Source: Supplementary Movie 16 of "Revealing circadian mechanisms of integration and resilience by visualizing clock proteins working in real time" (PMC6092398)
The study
The authors use high-speed atomic force microscopy (HS-AFM) to watch single molecules of purified cyanobacterial (Synechococcus elongatus) clock proteins, and ask how KaiA interacts with KaiC in different phosphorylation states.

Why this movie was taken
It is one of four movies of KaiC phospho-mimics with KaiA. KaiC-AA mimics the form unphosphorylated at both S431 and T432. KaiC hexamers are fixed on silane-treated mica (AP-mica) with the C-terminal (CII) end up, and KaiA is in the solution. The related figure used 1 µM KaiA without ATP. There are no cells and no fluorescent label: the orange scale shows surface height, brighter meaning higher. The authors scored KaiA binding and unbinding by eye, as a bright spot appearing or disappearing on a hexamer. Single panel. A title card comes first and fades into the recording. Labelled 10 frames per second; a clock at upper left is in seconds and reaches 9.9 s. Scale bar 25 nm.

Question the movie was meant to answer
Does KaiA bind KaiC-AA hexamers, and if so, how long does it stay on each one?

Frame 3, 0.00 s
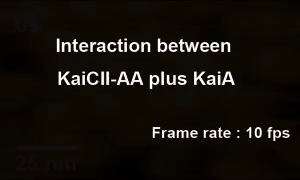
The system is the core of a cyanobacterial circadian clock, reduced to two purified proteins. KaiC is a hexamer of two stacked rings, CI and CII. From other work, CII adds and removes phosphates at T432 and S431 in an ordered daily cycle, and KaiA, a dimer, drives the phosphorylating half. It captures the flexible C-terminal tails that extend from CII, holding the A-loops out, which speeds nucleotide exchange and favours autophosphorylation. Later, KaiB on CI sequesters KaiA and lets KaiC dephosphorylate, but KaiB is not part of this experiment.

Here alanines at both sites hold KaiC in a mimic of the unphosphorylated state, the stage when KaiA's stimulation should be needed. Because these residues cannot accept phosphate, KaiA can come and go without advancing KaiC through its phosphorylation cycle. With CII facing up, its tails should be accessible to KaiA in solution, and each docked dimer should add height to a hexamer. How long that height persists would give the dwell time.

The present state cannot yet be read: the title card covers a very faint height image with a clock near 0 s, in which neither hexamers nor bound KaiA can be distinguished.

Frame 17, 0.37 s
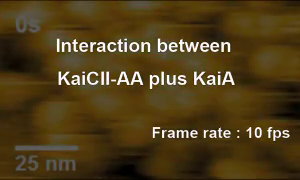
The KaiC-AA hexamers now come into view as a crowded layer of rounded mounds on the mica. Each is very roughly 12-17 nm across, plausible for a hexamer about 10 nm wide broadened by the scanning tip. Dark gaps between some of them are lower ground, probably exposed substrate. The ring's central pore is not resolved.

Several mounds carry a higher crest, some in neighbouring pairs. These may be hexamers already holding a KaiA dimer on their CII tails, which would mean binding was under way before recording began. Hexamers sitting at different heights or tilts could look the same, so only a crest that later vanishes or newly appears on a given hexamer would identify KaiA.

No binding or release can be read here: the movie's own clock stays at 0 s, and the whole layer brightens together because the title is fading, not because the proteins are gaining height.

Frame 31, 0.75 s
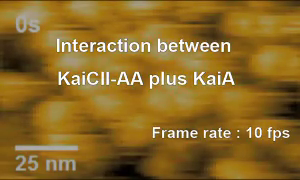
The KaiC-AA layer has not changed. Every hexamer keeps its position and relative height while the movie's own clock stays at 0 s, so this is still one recorded scan showing more clearly as the title fades. The persistence of the high crests therefore says nothing yet about how long KaiA stays bound.

The clearer view does give a better starting map. Crest height varies from hexamer to hexamer, with some mounds standing well above their neighbours and others low and flat. This would fit a mixed population in which some CII faces already hold a KaiA dimer and others are free, as expected if binding was near equilibrium before recording began. That remains a guess, because uneven seating on the mica would also produce it. The test comes when the clock runs: bound KaiA should leave and return on a hexamer that itself stays put.

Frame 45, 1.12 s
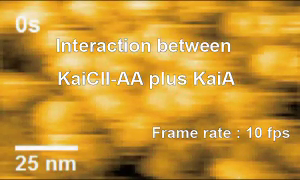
The KaiC-AA hexamers and any KaiA on them are unchanged. The same mounds keep the same relative heights, including the side-by-side pair of high crests near the middle of the layer, and the movie's clock still reads 0 s. The general brightening is the fade finishing, so no KaiA has been seen to arrive or leave.

This first scan, now at nearly full contrast, is a snapshot taken in about 0.1 s, and that sets what the coming record can resolve. A KaiA dimer that stays on the CII tails for several scans should appear as a persistent crest, whereas one that leaves sooner could be missed or cut off partway through a scan. Some mounds have ragged, streaked edges along the scan direction. Mobile tails or briefly attached KaiA might contribute, but imperfect tip tracking over a crowded layer would look the same.

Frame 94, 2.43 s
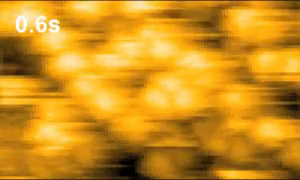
KaiA is probably already on many KaiC-AA hexamers, and one likely arrival follows as the movie's own clock starts to run. At the right edge of the layer, a site that is low at 0 s carries a high crest at 0.1 s, streaks low at 0.2 s and is high again from 0.3 to 0.6 s. That fits a dimer touching the CII tails, leaving and then staying for at least about 0.3 s. A loosely held hexamer settling there is the main alternative, since no clear mound was visible beneath it beforehand.

With the title gone, the central cluster shows three crests in every scan, about 8-11 nm apart. That is the spacing of neighbouring hexamers, so three adjacent KaiC hexamers, perhaps each holding KaiA, is the simplest reading. Toward the lower right, two smooth, much lower round mounds stay unchanged, as bare hexamers should. In a companion movie, tailless KaiC with KaiA forms a nearly uniform low layer, which supports this two-level reading.

At lower left, two mounds about 12 nm apart flicker. The lower one is high at 0.1 s, weak by 0.3 s and high from 0.4 s, when the upper one soon dims. KaiA could be exchanging on neighbouring hexamers, or the hexamers could be tilting.

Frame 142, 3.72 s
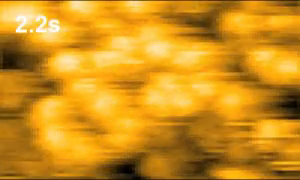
KaiA now probably comes and goes on some KaiC-AA sites within fractions of a second while staying on others. At lower left, a hexamer-sized mound holds its high crest through 1.3 s on the movie's clock, loses it by 1.4 s and regains it by 1.9 s. While the crest is missing, this mound and its neighbour merge into one even ridge that does not fall to the height of the bare mounds. KaiA leaving and rebinding is possible, but two KaiC hexamers tilting or shifting together fit just as well.

The right-edge site reported earlier is cut by sharp streaks at 1.4 s, whole at 1.5-1.6 s, split at 1.7 s and low at 1.8-1.9 s. It is high again at 2.0 s, dips at 2.1 s and returns at 2.2 s. The abrupt changes within single scans suggest release and rebinding faster than 0.1 s, though a loosely held hexamer under the tip would do the same. At the far left edge, a mound cut off mid-scan at 0.8 s is mostly gone from 1.1 s, and whether KaiA or KaiC left is unclear.

The three crests of the central cluster stay high but flatten slightly, so no release can be scored there. Two low mounds toward the lower right remain low throughout, apparently unvisited.

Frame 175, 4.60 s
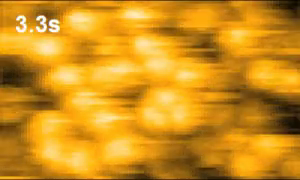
KaiA probably arrives on one bare KaiC-AA hexamer and leaves another in this interval. Toward the lower right, a low round mound that kept the same height in every scan through 2.4 s on the movie's clock swells at 2.5-2.6 s and carries a high crest at 2.7-2.8 s. It then stays raised through 3.3 s. Because the mound was there first, KaiA docking is the likeliest cause, although the broad swelling could include a second protein.

The clearest likely release is just right of the central cluster. A crest held from 0 s weakens after 2.8 s and is gone between 3.1 and 3.2 s. Two low round mounds about 11-12 nm apart are then visible, one close to the lost crest and one farther out, both as low as the bare mounds. KaiC therefore seems to remain while KaiA departs.

Up and to the left of the cluster, extra height appears at 2.5 s, sits about 10 nm away on a neighbour at 2.6 s, returns at 2.9 s and is gone by 3.0 s. These sites never fall to the bare level, so this could be a second KaiA or tilting hexamers. A crest at 2.9 s in the gap between that row and the right-hand pair has no clear hexamer beneath it.

The central cluster keeps its three crests. The layer drifts as a whole, so shared shifts are not protein motion.

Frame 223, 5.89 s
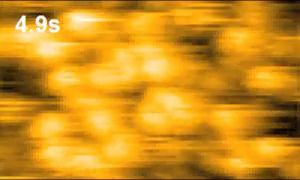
KaiA probably rebinds beside the central cluster and leaves two other sites. Right of the cluster, two low round mounds persist through 3.6 s on the movie's clock. Height returns diffusely at 3.8 s and forms a crest from 3.9 s that is still there at 4.9 s, a stay of at least about 1 s after a gap of roughly 0.6 s. The crest stands near the inner of the two mounds, as expected if KaiA returned to that hexamer.

The outer crest of the right-hand pair, high in nearly every scan from 0 s, is gone between 3.7 and 3.8 s and stays at the height of a bare mound. The change takes one scan after a possible stay of at least 3.7 s.

The right end of the row above the cluster has also been high since 0 s, apart from brief dips. It weakens at 4.5 s and is low from 4.6 s. As it drops, a crest stands about 10 nm farther out at 4.5-4.6 s, and from 4.7 s only a low, smooth, hexamer-sized mound is left at that outer place. KaiA may have passed to a neighbouring hexamer and then left it. Alternatively, a KaiC hexamer may have slid outward and then lost its KaiA.

The central cluster keeps its three crests throughout.

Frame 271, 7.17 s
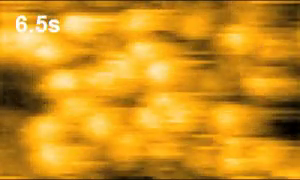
KaiA probably both stays on and leaves KaiC-AA sites here, so its dwell times vary. The site right of the central cluster keeps its crest from 3.9 s through 6.5 s on the movie's clock, dimming only briefly at 5.8 s, so its possible dwell is now at least about 2.6 s. The row end that lost its height at 4.6 s, and the smooth low mound just beyond it, both stay low throughout, so neither site shows rebinding for nearly 2 s.

A likely release occurs on the mound left of and below the cluster. Its crest stands through 5.6 s, flickers at 5.7-5.8 s, and leaves a lower mound from 5.9 to 6.5 s. KaiC seems to remain while KaiA departs, though a settling hexamer is possible.

A brief likely binding appears toward the lower right. Ground with a low round mound gains a very high crest at 5.6 s, is streaked at 5.7 and 5.9 s, and is low again by 6.0 s. A KaiA visit of one to a few scans would explain this. In the row above the cluster, two neighbouring crests strengthen at 5.9-6.2 s and fade by 6.5 s without reaching the bare level.

The central cluster stays high, its three crests surrounding a shallow dip. They are about 8-10 nm apart, too far for subunits of one ring, so they are probably three packed hexamers.

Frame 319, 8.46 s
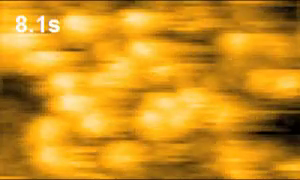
KaiA probably ends a long stay at the site right of the central cluster and then returns in shorter visits. The crest holds through 7.1 s on the movie's clock, so the stay that began at 3.9 s lasted about 3.2-3.3 s. It is gone at 7.2 s, back strongly at 7.4 s, weak and streaked at 7.5-7.8 s and clear again at 7.9-8.0 s. The adjoining edge of the cluster gains height already at 6.6-6.8 s, drops at 7.0 s and is often high again from 7.2 s. Because it rose before the loss and both sites are high together at 7.4 s, it is not simply the lost molecule moved across; a second KaiA or a loose hexamer is more likely.

On the mound left of and below the cluster, height returns briefly at 6.7-6.8 s, drops at 6.9 s and steadies as a rounded mound from 7.1 to 8.1 s. This fits KaiA touching and then staying after about 0.7 s of absence, though KaiC resettling could also do it.

Just above the cluster, a crest that had stood in every scan since 0 s breaks into streaks by 6.9 s. It is whole at 7.2-7.3 s, then weak, so a long stay may be giving way to short ones. On the left side, a mound gains strong extra height at 6.6 s, weakens at 7.4-7.8 s and brightens again by 7.9 s.

The three crests of the cluster remain high.

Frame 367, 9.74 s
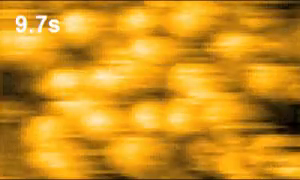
The central cluster suddenly loses one of its three KaiC-AA positions, while the other two stay. The upper crest, high in every earlier scan, is present at 8.7 s on the movie's clock and absent at 8.8 s. The ground left there lies well below the height of bare hexamers and stays low through 9.7 s. Losing KaiA alone should leave a low round mound, so KaiC itself probably came loose or moved away, perhaps with KaiA attached. The two lower crests keep nearly their old positions, about 10-11 nm apart. The left one breaks into streaks at 8.9 and 9.1 s but is whole again from 9.3 s, which could be brief KaiA exchange or wobble after losing its neighbour.

Just above the cluster, a crest absent at 8.3 s stands from 8.4 to about 9.3 s, weakens at 9.4-9.5 s, returns at 9.6 s and is gone at 9.7 s. This is plausibly a KaiA visit of roughly 1 s followed by a brief one. The row end, low since 4.6 s, is high again from 9.5 s. That fits KaiA rebinding after almost 5 s, but by 9.7 s a broad mound fills the place, so a hexamer may have moved in.

Right of the cluster, height keeps flickering, with a clear crest at 9.6 s. The mound below and left streaks at 8.3-8.6 s and is a smooth, lower mound at 9.3-9.4 s.

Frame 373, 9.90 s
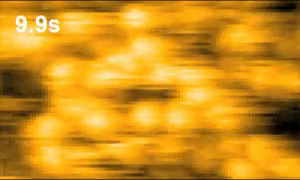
KaiA probably still exchanges on KaiC-AA as the record closes, with changes visible between scans only about 0.1 s apart. To the right of the two neighbouring crests in the lower-middle row, a low mound gains a strong crest at 9.8 s on the movie's clock and is low again at 9.9 s. This could be a KaiA visit of about one scan. However, a crest then stands on the adjoining ground, so a nearby rebinding or a shifting KaiC hexamer is also possible.

The two neighbouring crests and the one to their left hold through all three scans, as they have at nearly every earlier scan, suggesting long occupancy, fast rebinding or simply taller hexamers. Below them, a rounded mound breaks into low streaks by 9.8 s and does not recover. Losing the whole mound suggests that KaiC moved or came loose, rather than only releasing KaiA.

Overall, the movie supports reversible KaiA binding to KaiC-AA. Likely stays range from one scan to more than 4 s, and many hexamers never lose their height in the 9.9 s recorded, so long stays are cut short by the record while mobile hexamers blur the short ones.

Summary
KaiC's CII ring carries the clock's phosphorylation state, and from other work KaiA promotes phosphorylation by capturing the CII tails, mostly as one dimer per KaiC-AA hexamer (PMC6549140). KaiC-AA cannot accept phosphate at S431 or T432, so KaiA can bind and leave without advancing the cycle. The title fade showed one unchanged scan; the times below are from the movie's own clock.

Two heights recur: a few smooth, low round mounds, probably bare hexamers, and many high crests, probably hexamers holding KaiA. Most sites were already high at 0 s. One low mound gained a crest at 2.7 s. The site right of the central cluster fell to the bare level at 3.2 s, was high from 3.9 to 7.1 s, then flickered. The outer crest of the right-hand pair left at 3.8 s. The end of the upper row dropped at 4.6 s and rose again only at 9.5 s. At 8.8 s the central cluster lost one of its three crests, leaving ground below the bare level, so KaiC itself probably left there.

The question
Yes for binding, partly for dwell. Crests appear on and vanish from particular places within one or two scans, sometimes leaving a bare-height mound. Likely stays run from about 0.1 s (a crest at 5.6 s) to 3.2-3.3 s (3.9-7.1 s, start and end both seen). Longer ones were under way at 0 s: at least 3.7 s at the right-hand pair and about 4.5 s at the row end. Ten of eighteen sites followed stayed high in all 100 scans, so typical stays may be seconds or more, unless rebinding within 0.1 s hides gaps or some hexamers simply sit taller.

A mean dwell cannot be given: hexamers are crowded, some move, and many stays are cut off by the record. This movie has no KaiA-free scan, but companion movies help. High crests make up roughly 85% of detected peaks here, about half for KaiC-AE, a third for 27% phosphorylated KaiC, 5% for KaiC-DE and 2% for tailless KaiC, all with KaiA. Each movie may be height-scaled separately, and low mounds hide beside high ones, so only the order matters. It suggests that KaiA occupies the unphosphorylated mimic most.

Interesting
First, KaiA may have more than one way of holding on, because stays seem both brief and long. It might engage one or several CII tails, or nucleotide may matter: modelling elsewhere finds KaiA binds unphosphorylated, ADP-bound KaiC most tightly (PMC7271899), and the related figure used no ATP. Confidence is low to moderate. Dwell distributions from many hexamers, with ATP or ADP and at several KaiA concentrations, would test this.

Second, height lost at one site sometimes appeared about a hexamer away, most clearly at the row end at 4.5-4.6 s, before the outer place fell to a bare mound. KaiA might pass between neighbouring tails, keeping it near KaiC, but a sliding hexamer is at least as likely. Confidence is low. Sparse, firmly anchored KaiC should abolish transfer.

Third, the central cluster's three crests sat about 8-11 nm apart, the spacing of packed hexamers, and held for 8.7 s before one vanished within a scan while its neighbours stayed. Confidence is high that one position emptied, moderate that a whole hexamer left. Whether KaiA loosens or bridges hexamers is open; imaging the same patch before and after adding KaiA would help.

